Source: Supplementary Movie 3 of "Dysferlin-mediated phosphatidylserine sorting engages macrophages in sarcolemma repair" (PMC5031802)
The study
The authors wound the plasma membrane (sarcolemma) of single muscle fibres in live, anaesthetised 3- to 5-day-old zebrafish embryos with a two-photon laser (860 nm). They film how the lesion, which is sealed by a repair patch of proteins and lipids, is dealt with afterwards, and which other cells come to it.

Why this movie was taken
It is part of the basic description of what immune cells do at injured fibres. The myofiber expresses AnxA2a-mO (annexin A2a, a membrane-repair protein, fused to mOrange; red). Macrophages express GFP from Tg(mpeg1:GFP) (green; labelled, light blue arrow). Brightfield is grey. In the related figure the authors note that AnxA2a-mO bleeds through into the GFP channel. One merged confocal view, no side panels. The printed clock runs from 0 to 60 min over 61 frames, so about 1 min per frame (inferred). It is not stated whether 0 min is just before or just after wounding. Scale bar 4 µm.

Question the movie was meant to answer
What happens to the annexin signal at the wounded membrane, and how does the nearby macrophage behave over the hour?

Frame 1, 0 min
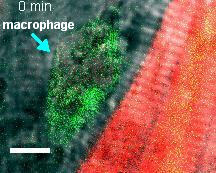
An intact-looking muscle fibre lies beside a macrophage that is already within a micrometre or two of it, and no repair patch is visible yet. The fibre's sarcolemma encloses contractile myofibrils, seen as cross-striations. AnxA2a-mO fills the fibre broadly up to a smooth edge with no bright focus, as expected for an annexin still mostly in the cytosol. From other work, a membrane tear lets in calcium, which drives annexins onto exposed acidic phospholipids such as phosphatidylserine, where they help build a plug. The frame therefore fits a fibre not yet wounded, or wounded so recently that annexin has not gathered; the clock does not settle which.

The mpeg1:GFP macrophage is about 13 µm long, lying roughly parallel to the fibre without clearly touching it. Its GFP is uneven, with dark pockets that are probably the nucleus or vacuoles excluding cytosolic GFP. Such closeness at the start suggests a tissue-resident cell rather than one recruited from afar, though its history is not shown. The GFP-channel signal deep within the fibre is probably annexin bleed-through, not macrophage material.

The experiment asks whether annexin concentrates at the lesion, what becomes of that patch, and whether this macrophage senses and handles it.

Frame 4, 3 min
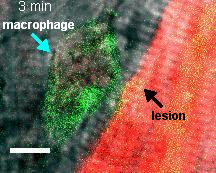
The fibre has now been wounded, and the macrophage is already reaching toward the damaged membrane. The lesion edge bulges by only about 0.2 µm at 2 min and by about 0.6 µm at 3 min. The 1 min frame essentially repeats the 0 min image, so the laser hit can only be placed before 2 min, and the opening frame was most likely pre-wound.

Calcium entering through the tear is probably driving cytosolic annexin onto the damaged membrane; in zebrafish fibres AnxA2a arrives more slowly than AnxA6, which starts within 30 s (PMC10831942). Gathering cannot be read directly here, because AnxA2a-mO is displayed close to its brightness ceiling throughout the fibre and does not rise at the lesion. The bulge could reflect local swelling, contraction of nearby myofibrils or membrane delivery.

What rises is the GFP channel. It brightens along the lesion rim, where annexin bleed-through is possible, and also in the gap, where there is no annexin to bleed through. The gap signal about triples between 0 and 3 min, so the macrophage is probably extending a thin process from its near edge while its body stays put.

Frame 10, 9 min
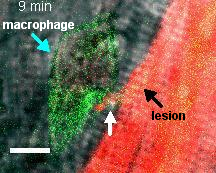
The macrophage reaches the wound with a thin process and then draws a strand of patch material back across the gap. From 5 to 8 min mpeg1:GFP bridges the annexin-free space between the macrophage's near edge and the lesion, at several times the level elsewhere along the fibre. The lesion meanwhile bulges by about 1 µm, and a focus in the GFP channel peaks there at 6 min. Annexin bleed-through from a growing patch and a macrophage process lying over it could both contribute to that focus; AnxA2a-mO itself is too close to its display ceiling to show condensation.

By 8 min an annexin-bearing strand leaves the lesion along the same path. At 9 min it reaches about 2 to 3 µm to the macrophage's edge and ends in a bright spot, while the GFP in the gap falls by more than half and the lesion focus fades.

Because the fibre makes the tagged annexin, the strand came from the fibre. A process that arrives first and then recedes as the strand appears favours active pulling over passive capture of shed debris, although no force is measured and uptake is not yet shown. In related work, phosphatidylserine on the outer side of the patch invites macrophages to it (PMC10831942).

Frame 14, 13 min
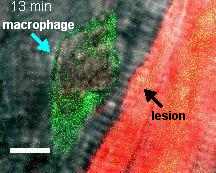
The macrophage has withdrawn its process with a first load of patch material, whose annexin signal then fades. By 10 min the bridge has broken on the fibre side, leaving an AnxA2a-mO streak about 2 µm long against the macrophage's near edge, and the GFP in the gap has returned to background. The streak dims through 11 and 12 min and is barely detectable at 13 min. The rest of the fibre does not dim, so bleaching alone is unlikely.

This sequence fits removal of patch material by the macrophage. Acidification of a phagosome could weaken mOrange, although the related td-mOrange2 keeps some fluorescence in acidic granules (PMC4474633). The streak stays at the cell's margin and no annexin-bearing vesicle is seen moving inward, so dispersal or loss from the focal plane remains possible. A small brightfield granule in the gap was there before the wound, so it is not a patch remnant.

The fibre keeps a low shoulder of about 0.4 µm at the lesion, with no bright focus and a smooth edge. That is compatible with a sealed membrane, though sealing is not measured here. The macrophage body stays in place, its far tip slightly sharper, so any handling is local.

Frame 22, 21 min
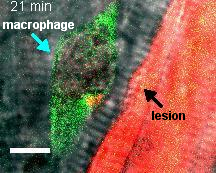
The fibre gives up a second load of annexin-bearing material, and the macrophage collects it at almost the same spot as the first. From 14 to 16 min a focus returns in the GFP channel over the lesion, and by 16 to 17 min the fibre edge swells a few tenths of a micrometre into the gap, so the smooth edge at 13 min was a pause. The focus may be annexin bleed-through from a renewed patch or the macrophage reaching over it. This time GFP in the gap itself rises only weakly, so a process in the plane is less clear than in the first bout.

By 18 min AnxA2a-mO spans the gap and a spot touches the macrophage. By 20 min the bridge has broken, leaving a cluster nearly 2 µm across on the macrophage, while the fibre edge has retracted and dimmed in the GFP channel.

At 21 min the cluster overlaps the GFP-rich cytoplasm more, as expected if it is being engulfed, though bleed-through and a single optical plane leave surface attachment possible. Repetition at one site strengthens active removal over chance capture of shed debris. The macrophage body stays put while its far tip lengthens by nearly 1 µm.

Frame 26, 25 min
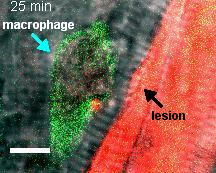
The macrophage is compacting the second load of annexin-bearing material while the fibre releases no more. The AnxA2a-mO cluster, nearly 2 µm across at 21 min, narrows into a streak by 23 to 24 min and is a rounded spot of about 1 µm at 25 min. That would fit soft patch material being packed into a phagosome, but the spot remains at the cell's near margin and overlaps the GFP less than before. This could mean a phagosome lumen excluding cytosolic GFP, or cargo still held on the surface, so the greater overlap at 21 min did not establish uptake. The second load has outlasted the first, without clear inward transport.

The macrophage also withdraws its far tip by roughly 2 µm and becomes blunter, while its body stays in place. The earlier lengthening was therefore transient probing, probably actin-driven, not the start of migration. The fibre's lesion keeps its low shoulder without a new bright patch, though the last pause shows this need not be final.

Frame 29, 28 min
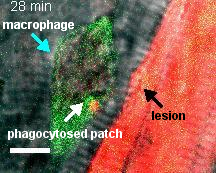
The macrophage keeps hold of the second load as a compact body, without carrying it deeper. The AnxA2a-mO spot stays about 1 µm across at the same near margin, shifting by no more than a few tenths of a micrometre, and is only slightly dimmer by 28 min. The authors now label it as phagocytosed patch. GFP-bearing cytoplasm borders its inner side and seems to curve over the top, as a phagocytic cup or a phagosome pressed under the membrane would. No complete GFP rim is resolved on the fibre-facing side, so internalisation is still their interpretation rather than something this plane proves.

Persistent fluorescence suggests that acidification and proteolysis have not yet removed much of the mOrange signal. The first load faded within about 3 min, so the two were probably handled differently, or the first drifted out of focus.

The macrophage's upper end becomes more pointed while its body stays put. The fibre's lesion shoulder does not change measurably, and nothing extends from it into the gap.

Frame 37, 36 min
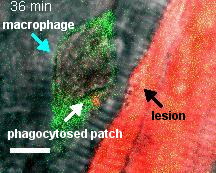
The macrophage probably reaches toward the lesion a third time, but no new load comes back in view. From 31 to 33 min the GFP channel brightens along the lesion edge while AnxA2a-mO shows no measurable rise. At 33 to 34 min a thin GFP-bearing process, without annexin, points from the macrophage's near margin toward the lesion over roughly 1.5 µm. It is fainter than the first process and has largely gone by 36 min. The lesion signal could still include bleed-through from renewed annexin binding; together these suggest that the site still attracts the macrophage half an hour after wounding, perhaps through remaining exposed lipid.

The macrophage still holds the second load at its near margin, where the spot has lost about a quarter of its brightness since 28 min. The fibre's own bleed-through signal does not fall, which argues against bleaching. Slow quenching or breakdown in a phagosome would fit, as would focal drift; inward transport is still not seen. The cell draws in its lower end by less than 1 µm and extends its upper tip slightly, so it reshapes without leaving. Its GFP now more clearly rims a large, rounded compartment, probably the nucleus or a vacuole.

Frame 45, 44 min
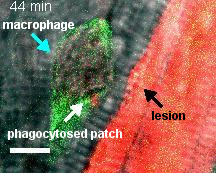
The macrophage keeps the second load where it took it, neither moving it inward nor clearing it, while the fibre sends out nothing more. The AnxA2a-mO spot stays at the near margin, wedged between the GFP-rich lower cytoplasm and the large GFP-poor compartment. It flickers from minute to minute and holds roughly level until about 42 min, then is slightly dimmer at 44 min. More than 20 minutes after capture, this fits slow digestion in a phagosome held in place beside a probable nucleus, but material stuck to the surface would look similar.

The fibre keeps its low shoulder without new swelling or a bright focus, and no macrophage process crosses the gap, so the third reach has not been followed by another transfer.

The macrophage's upper tip shortens and rounds by roughly 1 µm, with brief re-sharpening near 40 min, while its lower end lengthens slightly. These opposing changes suggest continued actin-driven probing around an anchored body rather than departure.

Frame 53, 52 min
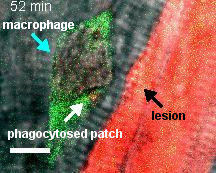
The macrophage still holds the second load at its near margin, about half an hour after taking it from the fibre, but the annexin signal is now weakening while the cell's ends keep reshaping. The AnxA2a-mO spot remains a little under 1 µm across just below the large GFP-poor compartment. It drops clearly near 47 to 48 min, stretches briefly at 49 min and is compact again by 52 min, when it is about a third dimmer than at 44 min. The fibre's own bleed-through signal holds, so bleaching is an unlikely cause; slow digestion or quenching in a phagosome fits, but focal drift would too. The mixed annexin and GFP signal there could mean thin cytoplasm around a phagosome, but bleed-through would look the same.

From 49 to 51 min the macrophage pushes its upper tip out by roughly 1 µm into a sharp point, then partly blunts it, while its lower end thins into a clearer tail. Actin-driven probing around an anchored body probably explains this, since the cell does not leave. A small GFP-poor pocket near the upper tip at 52 min may be a vacuole.

The fibre keeps its low shoulder and releases nothing, so the lesion has been quiet since the macrophage's third reach.

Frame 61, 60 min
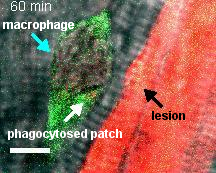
The macrophage ends the hour still holding the second load about where it took it, roughly 40 minutes after capture, with much of its annexin signal gone. The AnxA2a-mO spot recovers briefly at 54 to 55 min, then shrinks and dims to 60 min; over the last four minutes it averages about 40% of its brightness at 25 to 28 min. The loss is uneven but runs through the hour, and the fibre's own bleed-through signal does not fall with it. That fits slow quenching or digestion in a phagosome, though focal drift is not excluded. GFP-rich cytoplasm now flanks the spot more on the fibre side, which modestly favours engulfment, though bleed-through still limits that reading.

The macrophage's upper tip is blunt to about 57 min and re-sharpens by 60 min, while its tail broadens: more local probing, without migration. The small pocket seen at 52 min does not persist as a distinct body, so the vacuole reading is weak.

The fibre keeps its low shoulder and releases nothing more. It shows no spread of annexin clumps through its interior, which in other work accompanies calcium flooding and death when a patch is lost too early (PMC10831942). Over the hour it lost material in two bouts to one stationary neighbour, consistent with macrophage removal of the patch; membrane sealing and digestion remain unmeasured.

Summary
A torn muscle fibre plugs its sarcolemma with annexins and lipids; from other work, calcium entry drives this. Here the lesion edge bulged slightly at 2 min and by about 1 µm at 5 to 7 min; the 1 min frame repeats the 0 min image, so wounding can only be placed before 2 min. The macrophage extended a thin GFP-bearing process across the gap from 2 to 3 min, and it bridged to the lesion at 5 to 8 min. An AnxA2a-mO strand followed at 8 to 9 min and broke from the fibre by 10 min as the process withdrew; its signal had almost faded at 13 min. Signal over the lesion rose again at 14 to 17 min, a second load bridged the gap at 18 min, and it was on the macrophage by 20 min and a compact spot of about 1 µm by 25 min. A third, fainter reach at 32 to 34 min brought back nothing. The macrophage body stayed anchored and held the second load at its near margin to 60 min, while the spot dimmed unevenly to well under half. The fibre kept a low shoulder at the lesion.

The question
Annexin leaves the lesion in two loads that transfer to the macrophage, while the fibre itself stays brightly labelled. How strongly annexin gathers first cannot be read, because the fibre is shown near its brightness ceiling; the rise at the lesion is in the GFP channel, where bleed-through and macrophage process mix. The macrophage does not migrate: it reaches with a local process, takes both loads at nearly one site and keeps the second for about 40 min. Transfer is clear at 8 to 10 and 18 to 20 min. Active pulling is supported by the process preceding the first strand and by the repetition, but not proven. Engulfment is likely, but a single plane, bleed-through and the spot's marginal position leave surface attachment possible. Sealing and digestion are not measured. In this study's small-lesion movie, where no macrophage is labelled, the annexin patch stayed on the fibre throughout its 20 min.

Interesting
First, the macrophage reaches out before annexin leaves the fibre. GFP fills the annexin-free gap from 2 to 3 min and recedes as the first strand comes back. The process is fairly sure in the first bout, weaker in the third and unclear in the second; the cue, perhaps phosphatidylserine, is a guess. Image a membrane-labelled macrophage in z-stacks with a far-red annexin, which avoids bleed-through, and mask phosphatidylserine.

Second, the brightfield granule in the gap, where both loads pass, is already present at 0 min, so it is not patch debris. It could mark a pre-existing macrophage or matrix contact that fixes the pickup site. Its early presence is sure, its role is not; use a matrix label with membrane-labelled macrophages.

Third, the first load fades within about 3 min while the second declines over about 40 min without the fibre's bleed-through signal falling. Size, phagosome acidification or loss from focus could explain the difference. It is clear but rests on one cell; compare an acid-resistant and an acid-sensitive annexin tag in volume imaging, with V-ATPase inhibition.

